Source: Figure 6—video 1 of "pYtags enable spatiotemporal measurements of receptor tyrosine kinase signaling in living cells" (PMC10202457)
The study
The authors build a two-part biosensor called a pYtag. A chosen receptor carries a tyrosine motif (ITAM) at its C-terminus; a fluorescent tandem SH2 domain from ZAP70 (ZtSH2) is designed to bind that motif when it is phosphorylated. Most experiments use receptors added to the cells in extra copies.

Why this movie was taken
It tests the biosensor on a receptor at its natural expression level. In living HEK293T cells, CRISPR/Cas9 was used to add three CD3ε ITAMs and mNeonGreen to the cell's own EGFR gene. The cells also received mScarlet-ZtSH2, and low expressers were studied. Left panel: mScarlet-ZtSH2 (the reporter). Right panel: EGFR-CD3ε-mNeonGreen (the receptor), same field. Both are shown in grey. EGF (100 ng/mL) is added, presumably at 00:00. Spinning-disk confocal, raw frames without averaging. The printed clock runs from -01:00 to 11:20, read as min:s; frames appear to be about 20 s apart (inferred). Scale bar 20 µm.

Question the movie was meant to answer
Does the distribution of the reporter or of the receptor in the cells change after EGF, and if so when and where?

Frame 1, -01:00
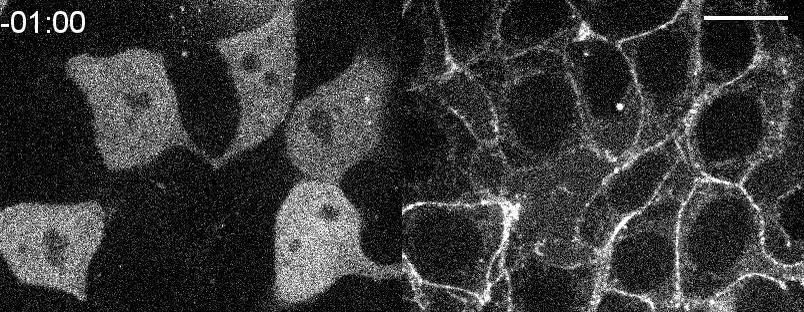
EGFR is a receptor tyrosine kinase that sits in the plasma membrane largely inactive until EGF binds. EGF then promotes dimerization, and the paired kinases phosphorylate each other's tails and, in these cells, the added CD3ε ITAMs. Doubly phosphorylated ITAMs should capture the tandem SH2 domains of ZtSH2, so reporter moving from cytosol to membrane would report receptor activity. Known work also shows that active EGFR is ubiquitinated and internalized into endosomes, where it can keep signalling. The test is whether receptors made from the cell's own gene provide enough sites to shift the reporter visibly.

Before EGF, the system looks unstimulated. EGFR outlines nearly all cells, most strongly along contacts, where two apposed membranes both contribute; only a few internal spots and a faint haze appear, perhaps receptor in transit or membrane above or below the focal plane. Only about five cells express clear ZtSH2, and they fill evenly through cytoplasm and nucleus, leaving dark patches that are probably nucleoli. ZtSH2 shows no rim where EGFR is concentrated, so few ITAMs appear to be phosphorylated, although a small bound fraction could hide beneath the free pool and noise. The reporter-negative neighbours can reveal receptor movement but not its phosphorylation.

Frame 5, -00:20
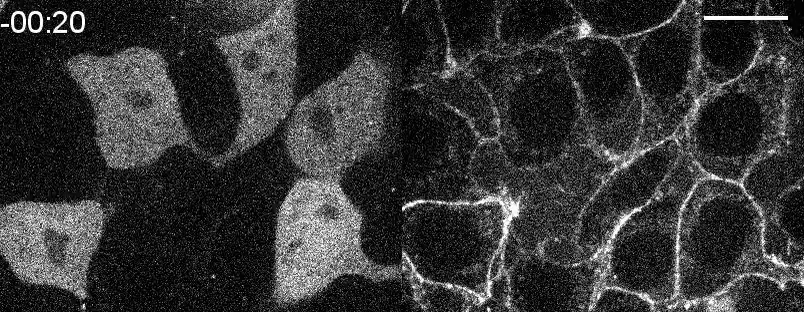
The cells remain at rest: over these 40 s, EGFR stays on the plasma membrane and ZtSH2 stays free in the cytoplasm and nucleus. The reporter-positive cells still show no rim along contacts where EGFR is plentiful, so any basal ITAM phosphorylation remains too low to detect. This steady distribution gives a baseline against which an EGF response can be judged.

One bright EGFR spot inside a reporter-negative cell persists at -00:40 but is gone by -00:20. It is probably a receptor-carrying vesicle that left the thin optical section, though a slight focus change could also explain it, as some membrane outlines sharpen or fade at the same time. A few small ZtSH2 specks in one cell likewise disappear; they have no clear EGFR counterpart, so they are not good evidence of captured reporter. Neither change indicates a wave of receptor internalization or activation.

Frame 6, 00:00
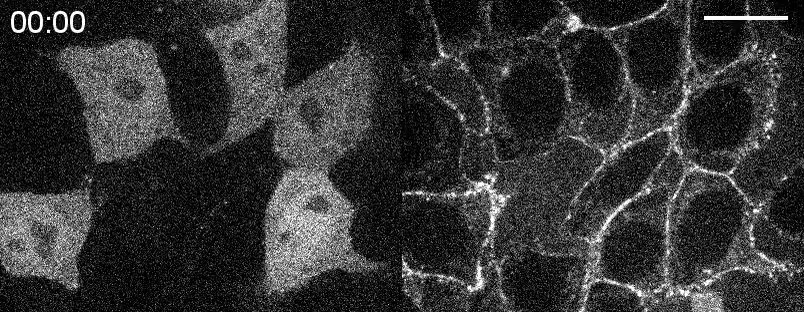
At the nominal moment of EGF addition, ZtSH2 may just be starting to respond. No rim marks the EGFR-rich contacts, so any bound reporter is still too sparse to see site by site. Yet in the lower-left, lower-right and upper-right cells the cytoplasm has dimmed by roughly 10–15% since -00:20 while the nuclei have changed by about 5% or less, so the nuclei begin to stand out. That is what a first, thinly spread capture of cytosolic reporter at the membrane would do, if EGF reached the cells a few seconds before this frame.

The hint is weak on its own: all cells shifted together by about 3 µm and the nucleoli look sharper, so the dish was probably nudged during EGF addition and a slightly different plane is in view, which could also change how bright cytoplasm looks against nucleus.

EGFR remains mostly at the plasma membrane, but some outlines look more beaded, notably around the rounded cell at the upper right and along the lower contacts. This could be early receptor clustering or coated-pit entry, or the change of plane. Both signs count as a receptor response only if they persist and grow.

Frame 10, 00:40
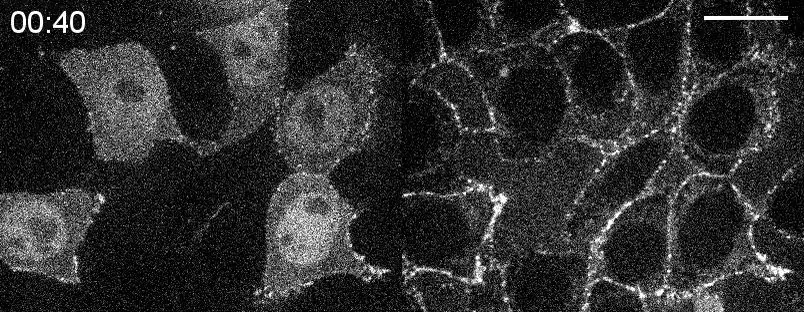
EGFR is now active: within 20 s of EGF addition, ZtSH2 collects in spots along the plasma membrane, and by 00:40 the rims are clearer. They are strongest at the lower-left cell's corner and the lower-right cell's contacts, where EGFR is also bright. Natural-level receptors therefore provide enough phosphorylated ITAMs to capture visible reporter.

In these two cells, the upper-right one and the upper-middle one, the cytoplasm has dimmed by about a quarter to a third since -00:20, while the nuclei have lost at most about 15% and now stand out. The membrane probably drains the nearby cytosolic pool faster than reporter leaves through the nuclear pores. The upper-left cell responds too, but less: its cytoplasm drops by about a sixth and a few ZtSH2 spots mark its sides. Its EGFR outline is faint, so it probably has fewer docking sites for its reporter.

EGFR beading now persists and spreads to contacts that were smooth at 00:00, strengthening the case for a receptor response, probably clustering or gathering in coated pits, though focus may contribute. Most spots still lie at the cell edge, so the reporter signal precedes any clear internalization.

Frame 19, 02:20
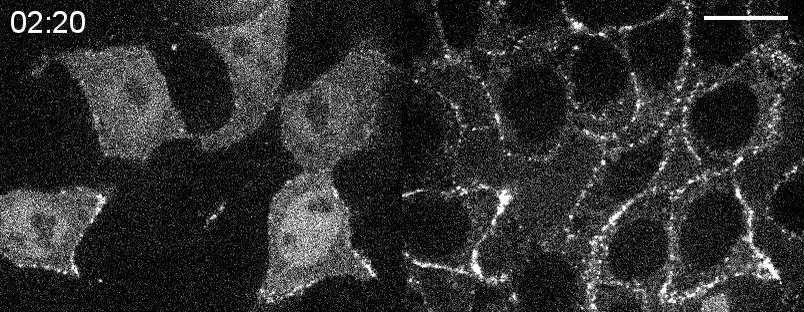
EGFR keeps signalling from the cell surface, and capture of ZtSH2 looks sustained rather than a brief pulse. Reporter still lines the lower-left cell's corner and lower edge and the lower-right cell's outer contacts, matching EGFR-rich membrane. A thin streak of ZtSH2 also sharpens along an EGFR-bright contact where no cytosolic reporter is visible; possibly a very low expresser has most of its reporter bound there.

The nuclei of the lower-left and upper-right cells now stand out less. Nuclear reporter has probably begun leaking out to replace the depleted cytosolic pool, although release from membrane or a focus change could also contribute: the upper-right cell's rim of spots has weakened. The lower-right nucleus remains brighter.

EGFR is breaking into more discrete spots, some now just inside the edge, especially in the upper-right cell. This fits early endocytosis, but membrane cut obliquely could look similar. Those inner spots carry no clear matching ZtSH2, so signalling from endosomes is not yet shown.

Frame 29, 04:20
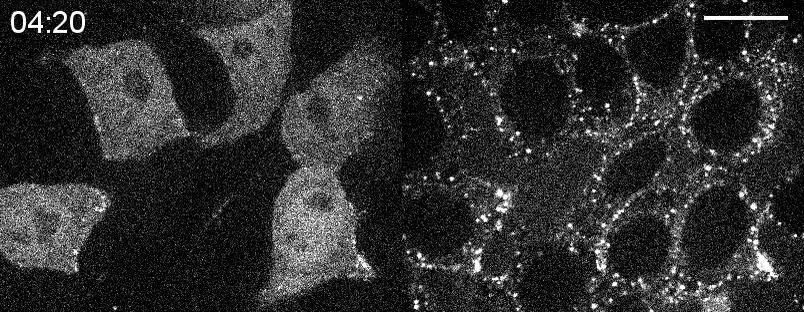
EGFR is now leaving the surface in bulk. Contact outlines that were nearly continuous at 02:20 break into separate spots by about 03:40, and by 04:20 many spots lie inside the edge, in the cytoplasm around the nuclei. Reporter-negative neighbours do the same, so ZtSH2 binding is not needed for this uptake. The growing, inward-lying spots are probably early endosomes, supporting endocytosis over clustering alone.

Membrane-bound ZtSH2 declines alongside: after holding to about 02:40, the lower-left rim thins to spots, and the thin contact streak fades as its EGFR line does. The lower-right cell's cytoplasm refills and its nucleus stands out less, so reporter is probably being released, through receptor removal, dephosphorylation or both. The exception is the lower-right corner, where a bright EGFR patch keeps its ZtSH2.

The vesicles take some reporter with them. From about 03:00, EGFR spots well inside the two lower cells and the upper-right cell carry on average slightly more ZtSH2 than the cytoplasm around them, most visibly at the lower-left corner and in the upper-right cell. EGFR spots in reporter-negative cells show none, so this is not receptor signal leaking into the reporter image. Some internalized receptors therefore probably remain phosphorylated from the start of uptake.

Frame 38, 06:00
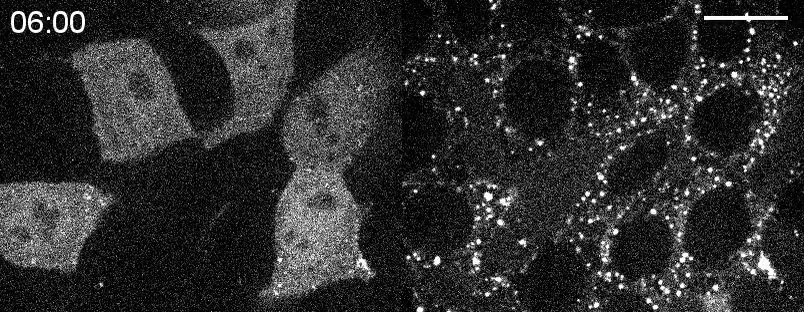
Internalized EGFR is now gathering into fewer, rounder and brighter vesicles. At 04:20 many small spots still traced beaded outlines; by 06:00 most remaining contact lines have broken up, leaving well-separated spots in the cytoplasm around the dark nuclei. In other cells, newly formed endocytic vesicles fuse into early endosomes, and that is probably happening here. The spots cannot be followed one by one through 20 s gaps well enough to see individual fusions, however, and vesicles drifting through the optical section could contribute.

ZtSH2 keeps returning to its free pool. The lower-left cell's rim is reduced to a few corner specks, and the lower-right cell's cytoplasm and nucleus are back near their resting balance. Part of the reporter stays on endosomes: in the two lower cells, up to about half of the brightest EGFR vesicles carry visible ZtSH2, including two large ones in the lower-left cell and several at the lower-right cell's lower left edge, while the dim vesicles show almost none. Receptor-rich vesicles probably offer enough phosphorylated ITAMs to stand above the free pool; a dim vesicle without reporter need not be inactive. The lower-right corner still holds both proteins, a lasting site of capture, though whether on surface membrane or clustered vesicles is unclear.

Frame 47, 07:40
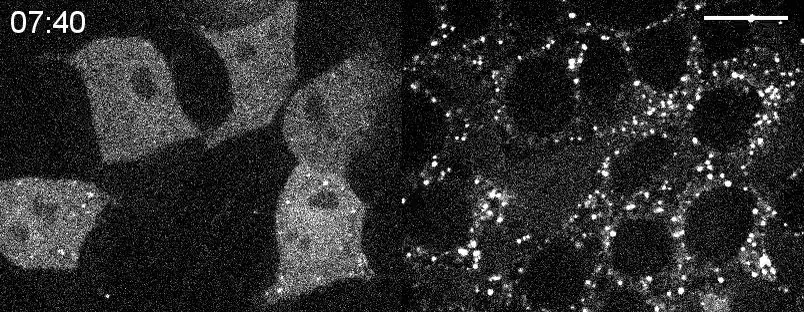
Internalized EGFR is holding more visible reporter: by 07:00–07:40, ZtSH2 on vesicles is clearer than at 06:00 in both lower cells. In the lower-right cell it now marks vesicles in the narrow upper end as well as the lower edge, and in the lower-left cell it marks vesicles near the right edge and lower right. About seven in ten of the brightest EGFR vesicles in these two cells now show reporter. Some internalized receptors therefore probably stay phosphorylated; fusion that packs more ITAMs into each vesicle could also make the signal easier to see. Dim vesicles still show little, so either they carry too few ITAMs to see or they differ in phosphorylation.

The surface response keeps fading. ZtSH2 at the lower-right corner falls by about a quarter between 06:00 and 07:40 and is left as a few specks, while the matching EGFR patch rounds up, stays bright until 07:20 and looks smaller and more broken up at 07:40. Reporter loss there may begin before receptor removal, as dephosphorylation would produce, but the patch is too bright for the display to show an early loss, and the neighbouring cell may own part of its EGFR. Elsewhere, EGFR endosomes remain clustered around nuclei, but a beaded upper contact shows that clearance from the surface is incomplete.

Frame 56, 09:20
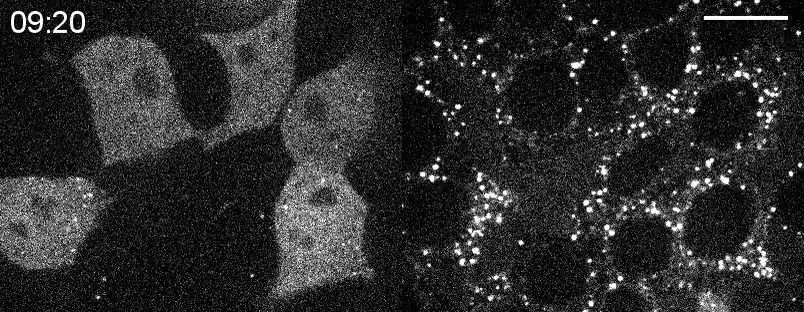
EGFR trafficking has moved on to consolidation: receptor vesicles are collecting beside nuclei and into clumps. In the lower-right cell, the group in its narrow upper end draws down against the nucleus between 08:00 and 09:20, and touching spots form brighter clumps. This fits inward transport, probably along microtubules, with endosome clustering or fusion, though individual mergers cannot be followed at this frame interval. Across the field, vesicle number and brightness change little over this interval, so the growth in vesicle brightness has largely levelled off.

The lower-right EGFR patch has opened into separate spots beneath the nucleus, which favours clustered vesicles over a lasting surface patch. ZtSH2 has largely left that corner, while specks recur on EGFR vesicles at the cell's upper end and in the lower-left cell's right side. Some endosomal receptors therefore probably still carry phosphorylated ITAMs, although most vesicles, chiefly the dimmer ones, show no detectable reporter.

Free ZtSH2 remains almost even between cytoplasm and nucleus, so the bound fraction is now small. Upper contacts still carry beaded EGFR, so surface clearance remains incomplete.

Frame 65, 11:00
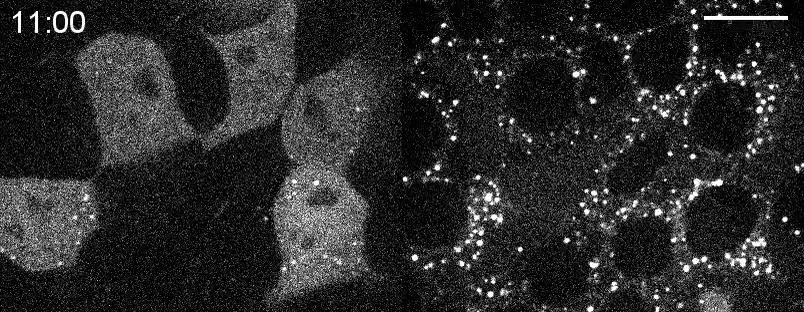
Internalized EGFR is still phosphorylated enough to hold reporter, and this is again among the clearest evidence in the movie. ZtSH2 spots sharpen from about 10:00 and persist to 11:00 where EGFR vesicles sit: at the lower-right cell's upper end, below its nucleus, and along the lower-left cell's right side. In the upper-right cell, two ZtSH2 spots also match EGFR vesicles. At least some endosomal receptors therefore probably keep phosphorylated ITAMs, with the tails still facing the cytosol.

Brighter spots need not mean renewed phosphorylation. At the lower-right cell's upper end, EGFR vesicles pack into a compact cap against the nucleus by 10:20, so clustering or fusion may concentrate existing docking sites enough to stand above free reporter. In the two lower cells, ZtSH2 is again seen mainly on the brightest EGFR vesicles, as receptor load alone would produce.

The lower-right corner itself stays nearly free of ZtSH2; the reporter in that region sits on vesicles nearer the nucleus. Free reporter remains nearly even between cytoplasm and nucleus, so the bound share is small, and many dimmer EGFR vesicles still lack visible ZtSH2.

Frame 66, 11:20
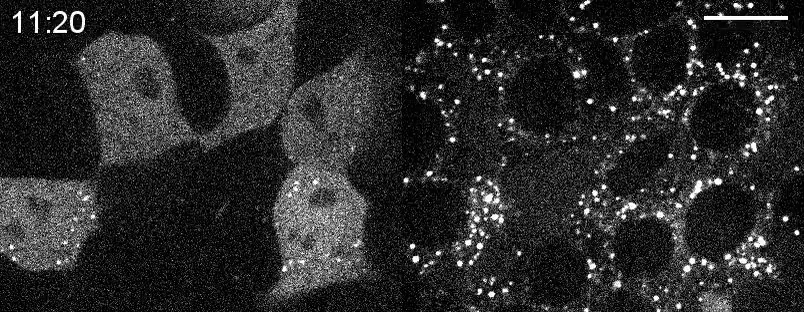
Internalized EGFR is still recruiting reporter as the movie ends, and the vesicles mostly hold position over this 20 s step. Across the field the typical bright vesicle has a counterpart within about 0.5 µm, and the receptor cap in the lower-right cell, which rearranges by under about 1 µm and stays pressed against the nucleus, is no stiller than vesicles elsewhere. That fits slow or confined movement of endosomes in general, not special tethering of the cap. ZtSH2 spots persist on EGFR vesicles at that cap, below the nucleus and along the lower-left cell's right side. At that cell's lower left, one reporter-bearing vesicle stays put and a second appears beside it, with EGFR and ZtSH2 arriving together, probably a vesicle moving into the optical section. The brighter ZtSH2 spot in the upper-right cell is no longer clear; its vesicle may have moved or left focus.

Overall, natural-level EGFR moves reporter within 20–40 s to the plasma membrane; that signal fades as receptors enter vesicles over minutes, and a small part stays with the receptor-rich endosomes. Dephosphorylation probably adds to the fall. Free ZtSH2 still dominates, so vesicles without visible reporter are not necessarily inactive. Recycling or degradation of EGFR cannot be judged here.

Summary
EGF activates EGFR at the plasma membrane, and paired receptors should phosphorylate their added ITAMs, which capture ZtSH2 from the cytosol. Before EGF (-01:00 to -00:20), receptor outlined the cells while reporter filled cytoplasm and nucleus; at 00:00 the cytoplasm of three cells had perhaps begun to dim. By 00:20 ZtSH2 appeared at EGFR-rich membrane, and by 00:40 four cells had lost about a quarter to a third of their cytoplasmic signal, with nuclei left brighter; a fifth responded less. Surface capture held to about 02:40 and was falling by 04:20, as receptor outlines broke into spots and many entered the cytoplasm. Free reporter returned to nearly its resting balance by about 06:00. EGFR vesicles became fewer, rounder and brighter up to about 07:00 and then gathered into clumps beside nuclei, probably through endosome transport, clustering and fusion. A small share of ZtSH2 rode on the vesicles from about 03:00–04:20, and was clearest at 07:00–07:40 and 11:00–11:20, suggesting that some internalized receptors stay phosphorylated. Reporter-negative neighbours also internalized EGFR, so visible reporter is not required for uptake.

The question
Yes, both proteins redistribute. ZtSH2 moves to EGFR-rich plasma membrane within 20–40 s (compare -01:00 with 00:40), declines there over minutes (04:20), and a small fraction is found on EGFR vesicles (faintly from about 03:00, plainly at 07:40 and 11:00–11:20). EGFR goes from continuous outlines to beaded membrane, then to cytoplasmic vesicles, with bulk internalization evident by 04:20 and perinuclear clusters by 09:20. Some beaded contacts remain late.

The movie answers clearly for early recruitment and receptor internalization. It answers fairly well for endosomal reporter: EGFR vesicles in reporter-negative cells show no ZtSH2 signal, which rules out leak between channels, but few cells express it, spots are dim against the free pool, and there is no vesicle marker. EGF timing is presumed, and no vehicle or phosphorylation-dead control is shown. In another movie of this paper, 3T3 cells carrying extra EGFR keep their ZtSH2 rim from about 01:40 until gefitinib is added near 11:40, after which reporter begins returning to the cytosol, so holding reporter there needs kinase activity.

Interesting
1. Nuclear ZtSH2 lags behind cytosolic depletion at 00:40, then evens out. Slow nuclear exit may briefly limit the reporter supply. Moderately sure, as the 3T3 movie also leaves nuclei brighter for minutes; release from membrane also contributes here. Photobleach the nuclear pool, or compare a nuclear-excluded reporter.

2. At the lower-right cell's corner, ZtSH2 holds until about 06:00 and then fades by about a quarter before the EGFR patch visibly breaks up (07:20–07:40). Phosphatases may silence clustered receptors before they disperse. Very tentative: it is one site, the patch is too bright for the display to show early receptor loss, and a neighbour may share it. Measure the reporter-to-receptor ratio at many unsaturated sites, with phosphatase inhibition or an EGFR kinase inhibitor added after EGF, and stain for phosphotyrosine.

3. ZtSH2 is seen mainly on the brightest EGFR vesicles: in the two lower cells about half of the brightest third by 06:00 and 55–70% for most of the time after 07:00, but almost none of the dimmest third. Receptor load per vesicle may therefore explain much of the unevenness, with real differences in phosphorylation on top; other work finds that endocytosed EGFR is dephosphorylated mostly near the nucleus, by PTP1B (PMC4716840). Fairly sure of the link with brightness, unsure of its cause. Image faster in three dimensions with Rab5 and Rab7 markers, normalize reporter to receptor per vesicle, and test ITAM tyrosine mutants.

